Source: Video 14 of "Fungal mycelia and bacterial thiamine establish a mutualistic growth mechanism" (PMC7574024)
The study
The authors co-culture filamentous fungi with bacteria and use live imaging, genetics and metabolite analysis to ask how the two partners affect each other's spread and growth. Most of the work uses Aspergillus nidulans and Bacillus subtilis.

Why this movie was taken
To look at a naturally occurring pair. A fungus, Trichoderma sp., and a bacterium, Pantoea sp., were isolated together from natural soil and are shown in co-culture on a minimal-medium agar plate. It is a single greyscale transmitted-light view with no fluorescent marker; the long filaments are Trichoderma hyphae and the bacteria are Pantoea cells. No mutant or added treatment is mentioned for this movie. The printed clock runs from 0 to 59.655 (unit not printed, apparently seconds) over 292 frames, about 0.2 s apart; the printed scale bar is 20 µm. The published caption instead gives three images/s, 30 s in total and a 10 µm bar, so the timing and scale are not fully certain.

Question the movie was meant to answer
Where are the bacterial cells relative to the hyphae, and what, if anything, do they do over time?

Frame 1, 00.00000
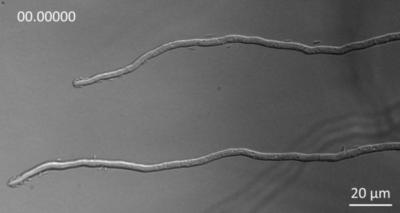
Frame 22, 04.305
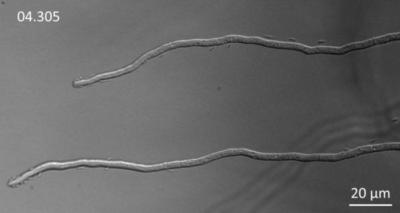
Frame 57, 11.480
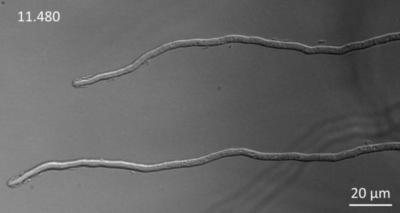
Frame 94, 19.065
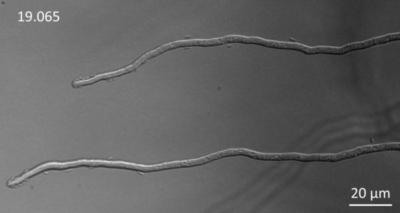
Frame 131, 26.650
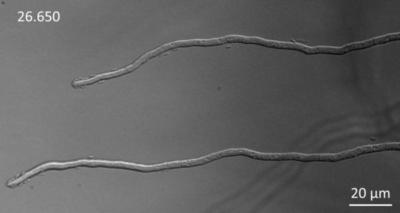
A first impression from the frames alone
Pantoea cells keep a persistent but exchanging crowd at both growing tips. Seen: small rods and specks surround both apices throughout, while single cells arrive from the flanks (lower tip by about 8.8 s, upper tip by about 22 s) and leave again (upper outer flank, about 37-43 s). None is detected on the agar ahead. A standing crowd of changing members suggests reflection or slowing where the film ends, attraction to tip exudate, or both. A physical dead end would enrich cells at the tip without chemotaxis, and the movie cannot separate these. It matters because a cell held at the apex is carried onto new substrate by growth.

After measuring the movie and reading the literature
Bacteria gather and swap places behind fungal tips
Soil bacteria swimming along a fungal thread collect in a small group just behind its growing tip, with some cells arriving while others leave and come back, much as already reported for other bacteria on other fungi.

The cause of this crowd is untested: no non-chemotactic mutant, inert fibre or arrested tip exists among the movies. What can be settled is whether Pantoea gather behind Trichoderma tips, and whether the members change.

They gather, with limits. Over two tips and four flanks, the zone 2-12 µm behind the apex holds more moving objects than the neighbouring shaft on three flanks, in all six ten-second blocks and at three thresholds. The fourth flank shows little or no excess. A harsh null for growth and compression noise also produces objects near the tips, so I give no fold value, and the near-continuous occupancy holds only at the lower thresholds. Cells were not found running onto the agar ahead.

They exchange. At a line about 21 µm behind the apex I count roughly 13 tipward and 10 outward crossings, including both tips; one of four flanks has no departure, and counts on another are ambiguous. About four outward runs are round trips. The departure listed at 37-43 s is one of them: the cell came back. Some faint static objects may be residents that never leave, and my filter under-counts those. Both tips grow only 1.2-1.4 µm during the movie, so carriage onto new substrate is not shown.

Elsewhere in the paper, one of five opened movies repeats the pattern: Video 3, B. subtilis on A. nidulans, has a nearly immobile core near the tip, an exchanging rear and a sparse shaft. Video 4 goes against a general rule, since its hyphae are coated throughout with no visible tip excess. The other three show no colonised tip.

My inference is that runs end where the water film ends and cells wait or slow before turning. Simple reflection would not enrich the tip. Arrivals on the most crowded flank stop farther back than most arrivals elsewhere, as in a queue, but that is four events. Attraction to exudate and partial adhesion remain possible; the first reader was right that the movie cannot separate dead end from attraction.

Little is new. The source reports B. subtilis remaining at tips and then reversing, and Pantoea reaching tips, and Fig 5B shows rods at a Trichoderma tip. Rahnella accumulates at Fusarium tips, and P. putida at film edges on Pythium. What remains is visible turnover in one further pair, at two tips over one minute, with uncertain scale and clock.

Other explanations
Attraction to tip exudate (about 20% as main cause): for, Rahnella, another enterobacterium, accumulates at Fusarium hyphal tips and reaches the fungus by pH-mediated chemotaxis. Against, many cells run outward and turn mid-shaft and Video 4 shows no tip excess by eye. Not tested.
Adhesion of resident cells with only outer cells exchanging (about 15% as main cause, probably a partial contribution): for, Video 3's nearly immobile core and faint static lines at 7-10 px. Against, cells on the upper tip reach and leave 10-20 px. Static Pantoea are under-counted by my method.
Wall texture, growth edge, compression noise: inflates counts (null 0.49-1.11) but cannot give tracks that join tip and shaft.
Passive carriage by growth or flow: unlikely for fast runs, which go both ways while tips advance about 1.3 um/min.
Chance (about 5%): only 2 hyphae, with shaft hot spots; Fig 5B and Video 3 tips agree.

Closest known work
Nearest: PMC7567819 (opened, passages). Rahnella aquatilis moves in the film on Fusarium oxysporum hyphae and accumulates in the tip region. Same: motile Gram-negative rod, film, tip crowd. Left as new here: a Pantoea-Trichoderma pair, and visible arrivals, departures and round trips at 2 tips.
PMC7574024 (source, opened): B. subtilis waits at tips and reverses; so remain-then-reverse is already published for another pair.
PMC13637486 (opened, passages): Pseudomonas putida accumulates at liquid-film edges on Pythium; supports a film-end cause, but not at apices.
PMC5780524, PMC4227525, PMC5462819 (not opened, search openings only): dispersal or co-migration on fungal networks; no tip crowd mentioned there.

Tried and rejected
Wall texture alone: rejected by tracks. Drift or repeated frames: none. Brightness-normalised object count: inflated on the dark right side, replaced. Fold enrichment: withdrawn after the null. Decorrelation as proof of exchange: withdrawn, quiet shaft decays almost as far. Automatic crossing speeds: unreliable for slow or crossing tracks, so residence time per um was not computed. Permanent loss at 37-43 s: rejected, the cell returned. Videos 1, 2 and 5 as tip tests: no colonised tip.

